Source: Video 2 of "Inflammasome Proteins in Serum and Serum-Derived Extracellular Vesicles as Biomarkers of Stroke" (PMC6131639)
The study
The authors measure inflammasome proteins (caspase-1, ASC, IL-1β, IL-18) in serum and serum-derived EV from stroke patients and control donors, and compare two commercial kits for isolating EV from serum: Invitrogen Total Exosome Isolation reagent and ExoQuick precipitation.

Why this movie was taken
It is the representative nanoparticle tracking recording for the ExoQuick isolation; a companion video shows the Invitrogen isolation. The EV preparation, apparently from stroke-patient serum (the caption does not say), was vortexed, diluted 1:1,000 in sterile PBS and recorded on a NanoSight NS300. There are no cells. It is a single greyscale view; no fluorescent marker is described, and this type of instrument normally images laser light scattered by particles suspended in liquid, whose motion is tracked to estimate size. 240 frames, 640 by 480 pixels. No clock or scale bar is visible in the frames supplied; frame interval and scale are not given.

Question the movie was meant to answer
What particles are present in the ExoQuick isolate, how many are there, and how do they move, as a basis for estimating size and concentration?

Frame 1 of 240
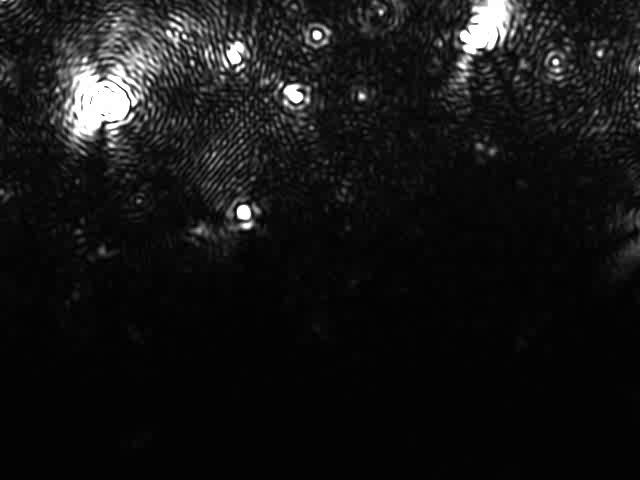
The system is a cell-free suspension of particles precipitated from serum: membrane vesicles that cells shed into the blood, carrying proteins and RNA from their parent cells. In this study the cargo of interest is inflammasome protein, caspase-1 and ASC with IL-1β and IL-18. ExoQuick is known to bring down vesicles by crowding them out of solution with polymer, so lipoproteins, protein complexes and vesicle clumps can come down too; scattered light alone cannot tell these apart. In PBS, water molecules should jostle each particle, small ones diffusing farther per frame than large ones, and tracking turns that motion into size.

At the start, the isolate looks sparse and very mixed. About half a dozen compact scatterers stand apart, some ringed because they lie out of focus, among many fainter specks. Two much larger, saturated, irregular scatterers are probably aggregates or co-precipitated material rather than single vesicles, since scattering climbs steeply with size; debris or something stuck to the chamber remains possible. Their fringes could hide small vesicles nearby, and the nearly empty lower half may be poorly lit rather than particle-free, so neither region gives a fair count. One frame cannot show which particles diffuse freely.

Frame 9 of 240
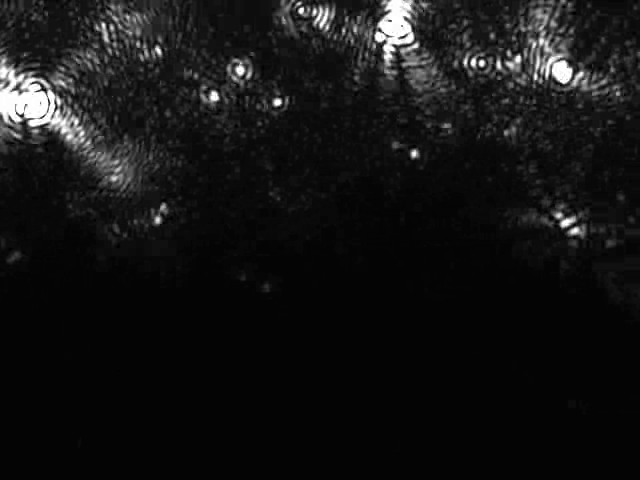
The whole suspension is flowing: nearly every scatterer I can follow, large or small, moves leftward at about the same steady pace, roughly an eighth of the field width in eight frames. Free diffusion would send neighbours in unrelated directions and move small particles farther, so the liquid is carrying them, probably by pumping or by residual flow after loading. Particle size has to be read from the jitter left after this drift is subtracted.

Both saturated bodies travel with the rest, so my earlier option that they are stuck to the chamber now looks wrong. The scattering lobes around the left one swing as it moves, and a compact scatterer below it dims and becomes elongated or double; tumbling of irregular clumps would explain this, although focus changes could contribute. Other bright particles have entered from upstream, so the count at any moment depends on which clumps are passing. The lower half stays nearly empty despite the flow, which keeps poor illumination likely.

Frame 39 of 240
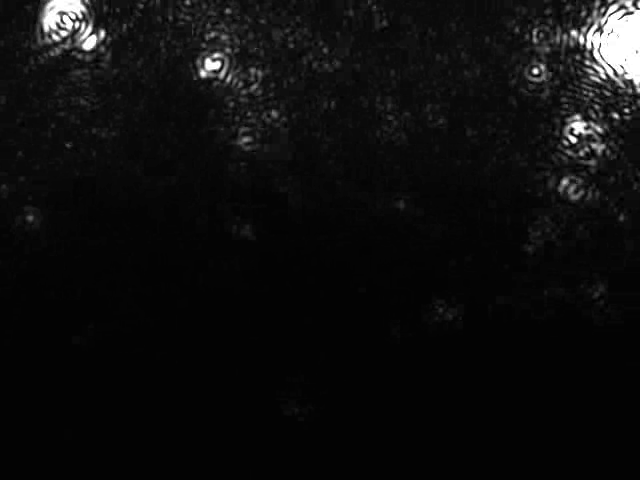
The flow keeps carrying the suspension leftward without slowing: the central saturated body crosses nearly half the field in 30 frames. My earlier "same pace" needs correcting, because the ringed particle ahead of it travels about a fifth slower, and the gap between them closes to about a quarter. So steady a convergence fits shear, with particles at different depths riding faster or slower layers, better than diffusion or attraction; they may overlap only in projection. Subtracting a single drift value would therefore leave false motion in the size estimate.

Several scatterers brighten, fade or change pattern as they travel, probably by tumbling or changing depth, so brightness is a poor guide to size. As the left clump leaves and others dim, much of the nearby speckle fades too, suggesting that it was partly interference, not vesicles. The lower half does contain particles: a faint one drifts through it, supporting weak illumination or poor focus there. Upstream, another saturated body arrives with smaller scatterers, again probably aggregate or co-precipitate.

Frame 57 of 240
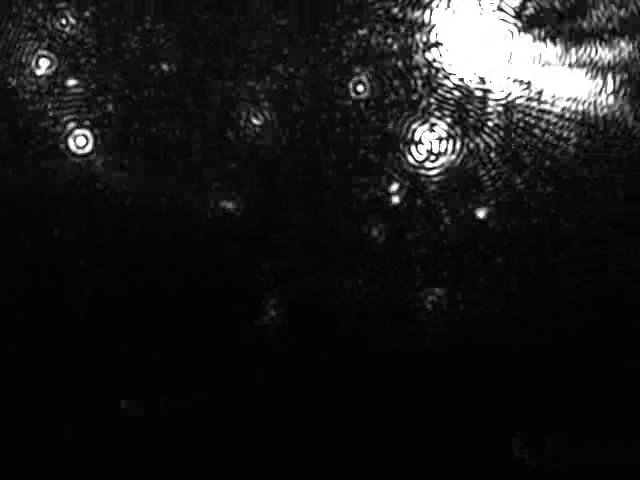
The large body that arrived at the upstream edge is now well inside the field and turning. Its main scattering streak swings from obliquely downward to almost straight upstream within about six frames, as expected if an elongated or faceted solid or aggregate tumbles in the flow. A lone, roughly spherical vesicle should not throw such a streak, so this is probably co-precipitate, a large clump or debris.

The clump below it keeps a round outer ring while its inner pattern reshuffles, consistent with a tumbling cluster of many scatterers. The flow averages about a quarter of the field in 18 frames but is not perfectly even: the whole suspension speeds up and slows by roughly a tenth about every five frames, as a stepping pump could do, though uneven frame timing is possible. The ringed particle ahead slowly outruns the clump, which again supports shear, because a shared pulse cannot change their spacing.

Smaller particles blink: one now near the downstream edge almost vanishes around frame 51, then returns as a sharp ring. Rotation, depth changes or interference could each do this. Such gaps could break tracks, and the large body's glare probably hides dim vesicles nearby, biasing both count and size.

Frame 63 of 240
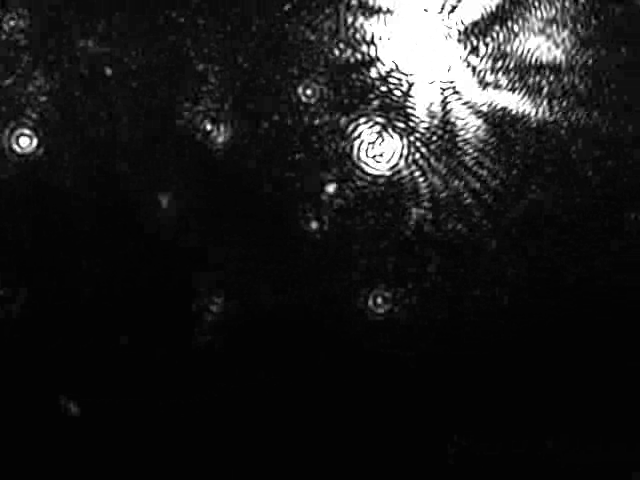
Different layers of the suspension are flowing leftward at different speeds. The large body, the round clump and the ringed particle ahead of them each travel about 8% of the field width in six frames, while small scatterers just below cover about 10%. The gap between the ringed particle and clump does not widen this time, so that pair is weak evidence for shear, but the faster neighbours support it better.

Just ahead of these, what looked like one particle twice resolves into two ringed spots. Each spot changes brightness separately, yet their spacing is nearly the same in frames 58 and 60. That suggests two reflecting parts of one elongated aggregate or fibre, although two vesicles riding together are possible; tracking could count one object as two.

The large body's main streak breaks into a fan of lobes, so it is still tumbling. A speck below it vanishes, then flashes back near frame 62 about where the drift should have carried it, so disappearance need not mean loss.

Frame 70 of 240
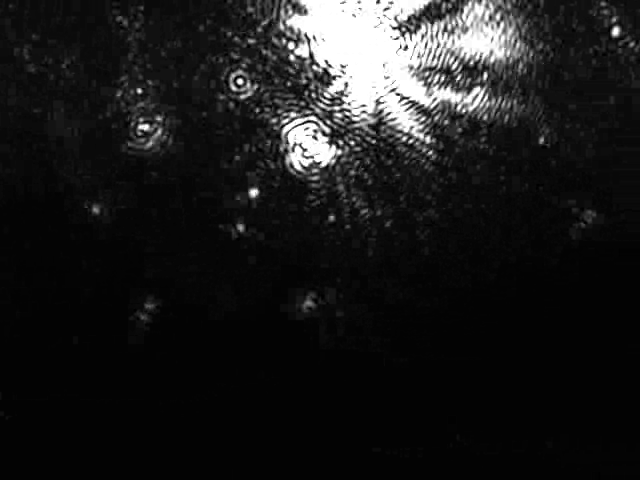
The suspension still flows leftward with most members in step: the large body, the round clump and most smaller particles each advance about 11% of the field in seven frames. The two specks below the clump gain only slightly, at just under 12%, so shear here is weaker than the 8% versus 10% I reported last time suggested. Paths also spread a little, the ringed particle ahead of the clump rising while a speck farther ahead sinks, which could be diverging flow or residual diffusion.

The two-spot scatterer keeps its two members one above the other, but the upper one is faint from frame 63 to 69 while the lower blurs between rings and speckle. A third, ringed particle shows beside them at 64, 67 and 69 and edges ahead, so it is a separate neighbour and not one of the two spots spreading away. The faint upper spot and ringed lower one at 70 therefore still fit one tumbling, extended aggregate, or two particles riding together.

The large body's lobes keep shifting as it turns. A lower ringed particle nearly vanishes at frame 68, then partly returns, while the bright leading one exits and others enter upstream, so the sampled population keeps changing.

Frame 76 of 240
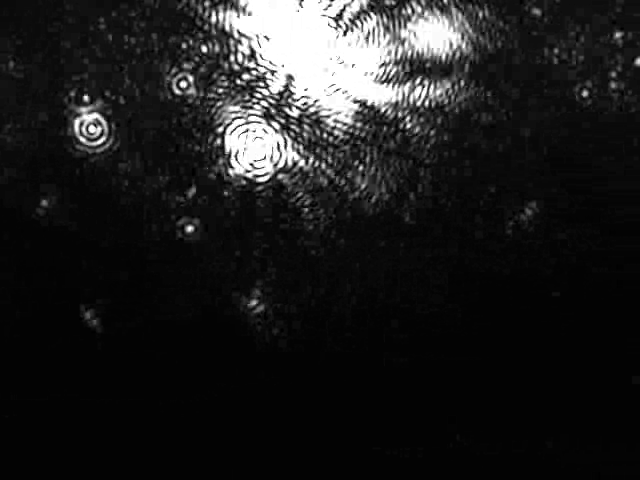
The suspension is still being carried leftward: the large body, round clump and most smaller particles advance about 8–10% of the field in six frames. The small spread in speeds fits mild shear plus jitter.

The round clump's ringed outline widens by roughly a quarter to a third within the first two frames and then holds, while its inner pattern reshuffles and a dark notch comes and goes on the side facing the large body. So quick a step gives no reason to infer growth or fusion. It also suits rotation and interference with the larger body's light better than a steady drift out of focus.

The two-spot scatterer trades brightness between its ends, but whenever both show, they travel together, their spacing shrinking only slightly. A single tumbling aggregate still fits, as does a separate neighbouring pair.

Of the two specks below the clump, one fades to a faint smear while its companion sharpens into a ring. Flickering is therefore particle-specific, and a dim moment could cost a vesicle its track.

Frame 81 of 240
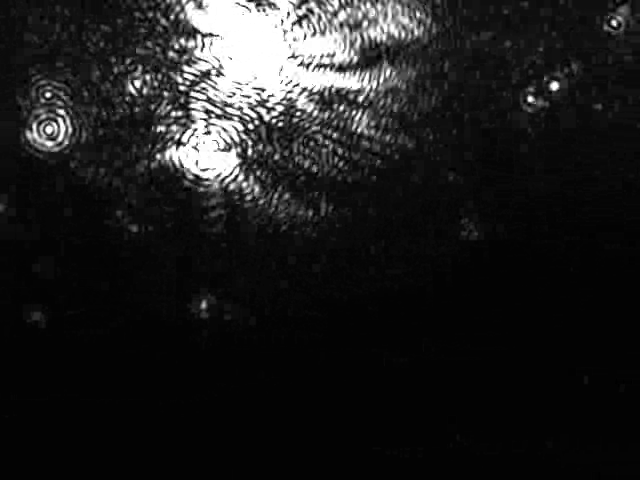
The flow continues to carry the whole suspension leftward, with clear differences in speed. In five frames the ringed particle and the two-spot scatterer ahead of the round clump advance about 7% of the field, the clump about 8%, and several dim particles below nearly 9%. Mild shear between depths probably explains this, though centres of flickering, irregular scatterers are uncertain.

The clump's neat rings break into speckle and side flares, but its outline does not keep widening. That again favours tumbling plus interference with the large body, whose streaks also keep swinging as it turns.

The two-spot scatterer's upper spot nearly vanishes at frame 78, becomes ringed at 79 while the lower one smears, and both are ringed by 81. Their spacing widens only slightly, so one tumbling aggregate remains plausible, but so do two co-drifting particles. Upstream, another pair keeps its spacing although one member disappears at frame 80 and returns, showing again how flicker can undercount particles.

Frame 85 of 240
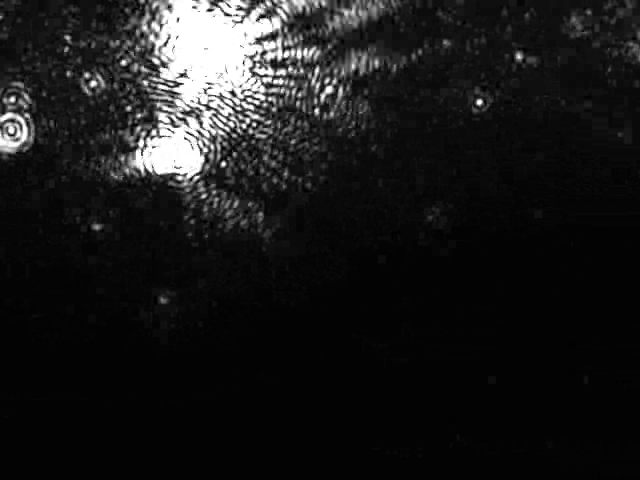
The flow still carries the suspension leftward, but speeds differ: over four frames the round clump covers about 5% of the field, the large body about 6%, and the ringed particle just ahead of them about 7%. Mild shear fits, though centres of saturated bodies are hard to fix.

The large body is still turning. Its upstream streaks narrow and fade by frame 85, and that glare retreats enough for faint specks behind it to be judged better. The clump's saturated core becomes broader and flatter underneath, more likely a new orientation of an irregular aggregate than growth.

In the trailing upstream pair, brightness passes to the leading member; its partner dims and is lost by frame 85, while the survivor travels about 8% of the field. Fading probably reflects rotation, depth or interference, so loss cannot be read as disintegration.

In the dark lower half, a very faint scatterer drifts while a nearby speck stays fixed. The fixed one appears abruptly at frame 81 as a straight-edged patch that then does not change, so it is stale image data left by video compression, not material stuck to the chamber, and should not be counted as EV.

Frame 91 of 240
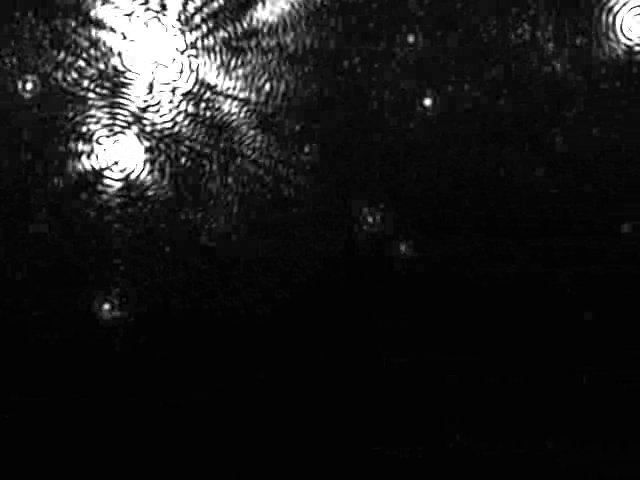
The flow is still carrying the suspension leftward. The large body, round clump and lone survivor of the trailing pair each advance about 8% of the field in six frames, the ringed particle ahead and a faint speckled one below about 10%, which again fits mild shear.

The retreat of glare I noted last time was only temporary: the large body's upstream streaks flare at frame 86, fade, and give way to an obliquely downward lobe by 91, as continued tumbling predicts. The clump throws a downstream flare, looks double at frame 88, then is round again at 89. A reversible change like this favours rotation or interference over growth, splitting or fusion.

A faint companion, probably the pair's lost partner, shows again behind the survivor from frame 86, is still visible at 90 and is gone at 91, so its earlier loss was probably not disintegration. The two-spot scatterer exits with its identity unresolved, while another large ringed scatterer enters upstream. In the lower half the straight-edged compression patch still does not drift, so it stays excluded from the count.

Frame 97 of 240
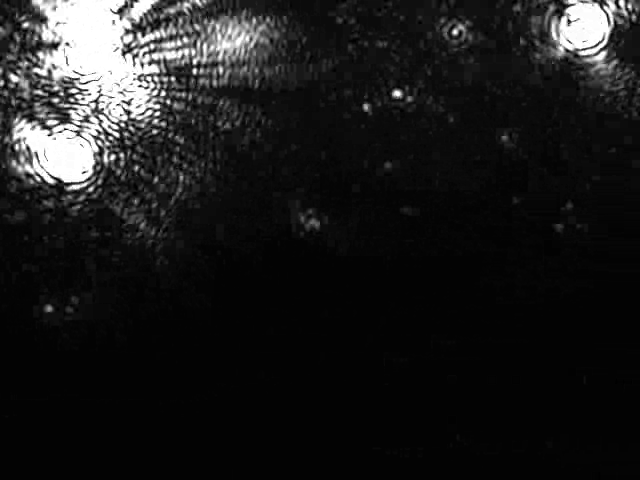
The flow still carries the suspension leftward at a nearly common pace: the round clump and newly entered large scatterer advance about 8% of the field in six frames, and the large body, speckled particle and lower scatterer about 9%.

The clump is probably tumbling. It throws an obliquely downward upstream flare that lengthens through frame 93, then weakens as a lobe appears on the opposite side and persists. Such reorientation suits an irregular or flat-sided aggregate better than a spherical vesicle, although interference with the large body contributes.

The trailing pair now supports the view that its lost member was only dim. By frame 97 the survivor fades at its expected position while a bright partner appears behind it, so a tracker following brightness could switch identity and record a false upstream step. The lower ringed particle nearly vanishes at frame 92, then reappears as speckle and separated spots. This could be an extended cluster rotating or neighbours flickering; it does not establish splitting.

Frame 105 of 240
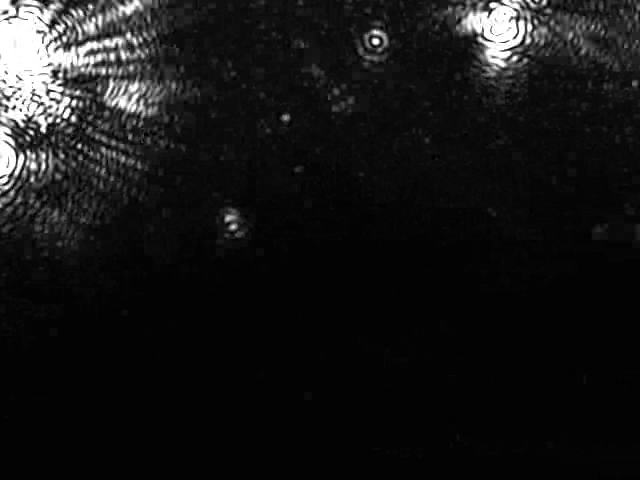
The flow keeps carrying the suspension leftward, and the field is trading one set of bright scatterers for another. The ringed particle, the speckled particle and the newer large scatterer each advance about 12–13% of the field in eight frames, while the round clump is leaving at the downstream edge with the large body close behind. Their centres are now clipped or saturated, so their apparent lag is weak evidence for shear.

The clump's obliquely downward lobe brightens until frame 102, then fades, and the newer scatterer's flares also change direction, so both probably tumble as irregular aggregates.

The trailing pair strengthens the identity-switch argument: its leading member brightens again by frame 101 and its partner disappears by 104, although both held similar spacing at 97 and 102. The ringed particle nearly vanishes at 98, then returns with sharp rings, while the speckled one passes through spots and bands. Depth, rotation or interference could explain these changes; none requires vesicles to form, break or fuse.

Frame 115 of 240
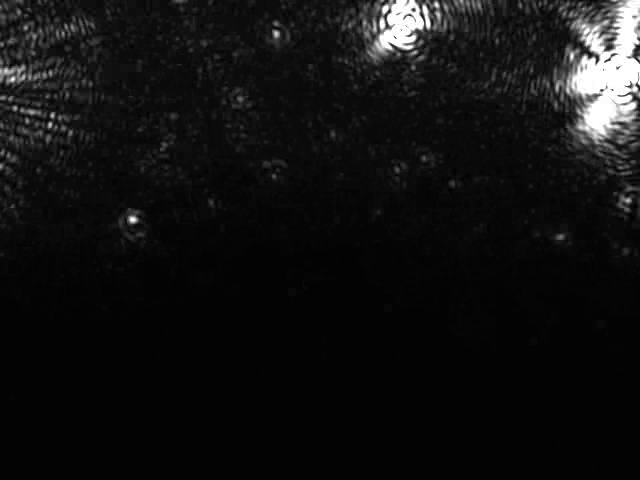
Flow is replacing one load of coarse material with the next. The large body and round clump leave downstream, while another saturated, many-lobed scatterer enters upstream by frame 110. Like its predecessors, it is probably a tumbling aggregate, co-precipitate or debris. Such arrivals are now a recurring feature of this diluted isolate, so much of the scattered light probably does not come from single vesicles.

The ringed particle, the speckled one and the large scatterer near the top each advance 15–16% of the field in ten frames; a small dim speck moves slightly faster, fitting mild shear. The departed bodies still throw streaks into view after their cores exit, so particles outside the field can hide or mimic vesicles within it.

A compact scatterer upstream of the speckled one brightens at frames 108 and 112, then almost vanishes at 113. The bright spot seen at 115 lies too far upstream to be it, so linking them would create another false identity switch. The speckled particle changes from spots to a cross-like pattern, then one off-centre spot, again favouring rotation or interference.

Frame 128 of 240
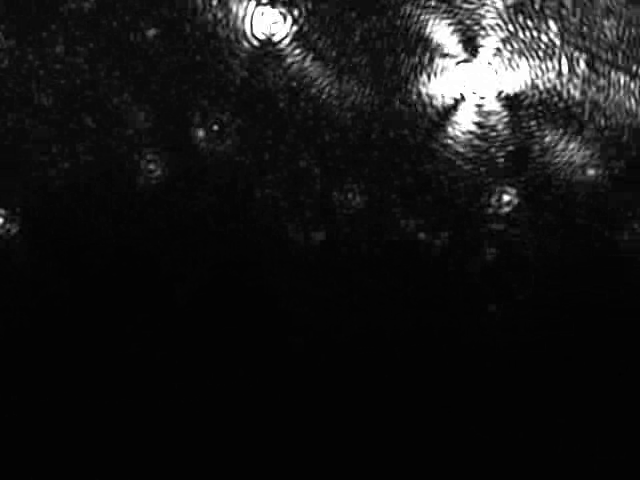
The flow still carries the suspension leftward at a nearly common pace: in 13 frames the many-lobed body advances about 22% of the field, the large scatterer near the top about 21%, and the speckled particle about 20%, so any shear is mild. The streaks left by the departed bodies fade by about frame 124, leaving a calmer downstream background. That again suggests much of the fine speckle was their scattered light, not vesicles.

The new body is probably a tumbling, irregular aggregate or debris. It passes from a rounded core with one downward flare to crossed arms by frame 121, then to several arms. A downward streak overlies the ringed particle beneath it at 124–126, when its rings dissolve into bands; a bright, ringed form returns by 128, favouring interference over breakup.

Its lower companion keeps similar spacing but blinks: it is faint at 117, clear at 120–123, dim at 124, clear again at 125–127 and nearly lost at 128, so dimming could cost it a track. The speckled particle switches between one, two and several spots while leaving, consistent with a rotating cluster.

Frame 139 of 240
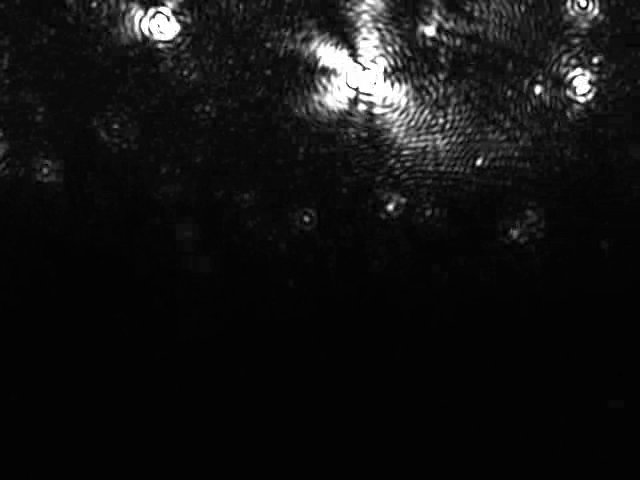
The flow continues leftward without an obvious pause. In 11 frames the many-lobed body, the ringed particle beneath it and the large scatterer near the top each advance 17–18% of the field, while a dim particle farther downstream covers about 16%. Mild shear still fits.

The many-lobed body keeps tumbling: a broad downward fan at frame 130 narrows to crossed arms by 133, then a smaller core with fewer lobes. The fall in saturation is therefore not evidence of breakup.

A compact speck behind it stays visible throughout and drifts with the flow even where fringes cross it, so it is a real particle, probably a better tracking target than its neighbours. In contrast, a small ringed particle ahead is sharp at 130, lost at 132 and visible again by 133. The lower companion now shows repeatedly from 130 to 137, then fades.

Upstream, a bright ringed scatterer enters by 133 with smaller particles around it. Whether these are vesicles, lipoproteins or clumps cannot be told from scatter.

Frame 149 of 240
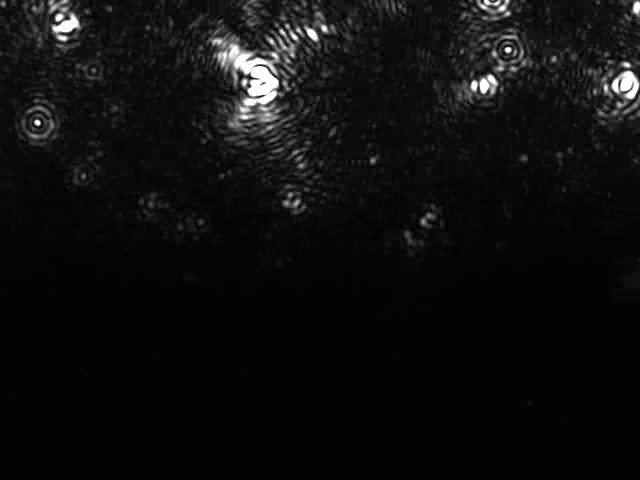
The flow still carries the isolate leftward, and shear is now better supported. The many-lobed body, the bright upstream scatterer, the ringed particle and the two-spot scatterer each advance about 15–17% of the field in ten frames. A ringed particle near the downstream edge covers only about 12%, lagging steadily throughout. It probably rides a slower layer; its neat concentric rings suggest a compact scatterer out of focus, making its position more trustworthy than a clump's. A faint speck in the dark half also drifts, at about 13–14%.

The many-lobed body keeps tumbling: its broad fan shrinks to a rounder core by 147, then lobes partly return. The ringed particle beneath goes from a side-by-side pair at 141 to single, then multiple spots, fitting a rotating cluster rather than splitting. A ringed neighbour appears intermittently above it.

I called the compact speck behind the body a better tracking target; it now dims and is hard to separate from fringes at 144. Another saturated scatterer enters upstream by 147, so coarse material keeps arriving.

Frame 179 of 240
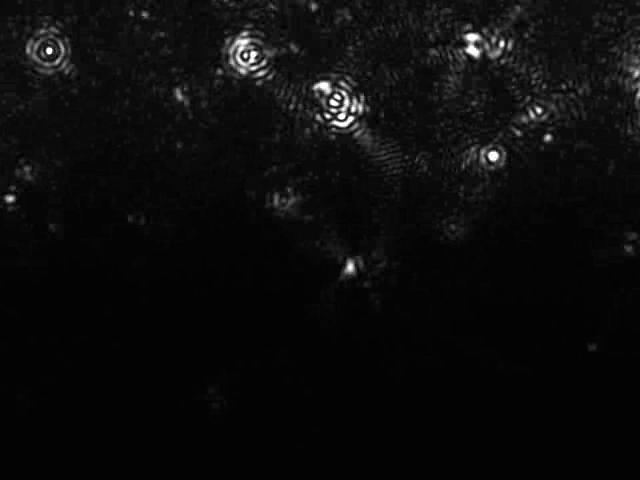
The flow still carries the isolate leftward at near-constant pace, and mild shear is better supported. Over 30 frames the formerly two-spot bright scatterer covers about 47% of the field and the saturated one behind it 45%, but the ringed particle above covers only about 41%, so its lag behind the bright one grows almost threefold. A dim speck in the dark half covers nearly 49%, if intermittent sightings are one particle, so the slower pace I gave there does not hold.

In the lower middle, two or three dim spots give way to one bright, ringed spot at 164, then to a faint double by 169. That suggests a rotating cluster or interference, not fusion. The trailing saturated scatterer breaks into separate spots and is compact again by 179, as a tumbling aggregate would. The many-lobed body loses its arms before leaving, while another saturated body enters upstream and soon dims, so neither coarse material nor brightness gives a stable measure of vesicle number or size.

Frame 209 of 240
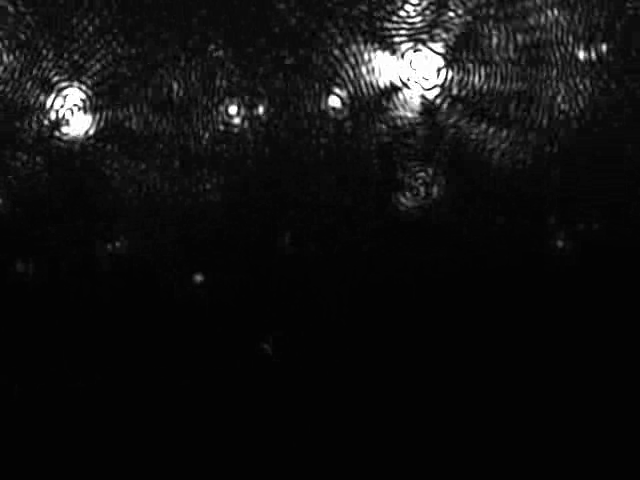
The flow still carries the isolate leftward, and shear is clear. Over the first 25 frames the ringed particle near the top and the saturated clump behind it advance about 34% of the field, whereas a compact particle farther upstream covers about 42%. The dim dark-half speck now supports my earlier guess that it is one particle: it fades at 189 but stays on its line, covering about 51% in 30 frames. No single drift value would suit all of these layers.

A very large saturated body enters by 189 and swings its scattering arms from obliquely upstream at 199 to mainly downstream by 209, probably a tumbling aggregate, co-precipitate or debris. Its fringes flood the surroundings, likely hiding small vesicles. The bright scatterer ahead shrinks from a saturated disc to a small spot, while the lower-middle one spreads into speckle; rotation, focus or interference explains both better than mass loss or breakup. The compact particle just mentioned is bright to frame 200, weakens, flashes on its path at 204 and 206, and is not seen from 207, another track likely cut short.

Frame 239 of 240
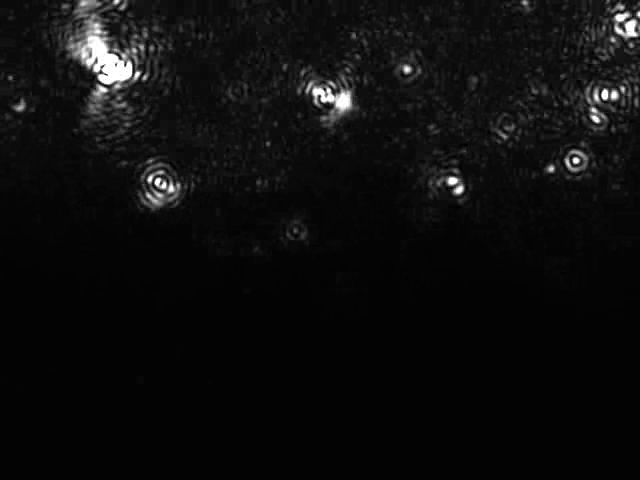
The flow carries the isolate leftward to the end, and particles still ride layers of different speed. Over 30 frames the large saturated body and the compact scatterer ahead of it advance about 48–49% of the field, but the ringed particle beneath only about 40%, steadily dropping behind. Another broad-ringed particle, which appears by 224, is just as slow, covering about 20% in 15 frames against 25% for its smaller neighbour. Wide rings on both laggards suggest they lie at a different depth, closer to a wall or slower layer.

The body's arms keep swinging and its core becomes smaller and irregular by 239, fitting a tumbling aggregate or debris. As its upstream glare weakens, the ringed particle beneath changes from speckle to clean rings, and new scatterers are easier to see, though others have simply entered. The compact scatterer vanishes at 229, then returns on its path.

Overall, the movie shows a mixed, flowing isolate; it cannot show which scatterers are vesicles, and coarse material and flicker probably bias their count and size.

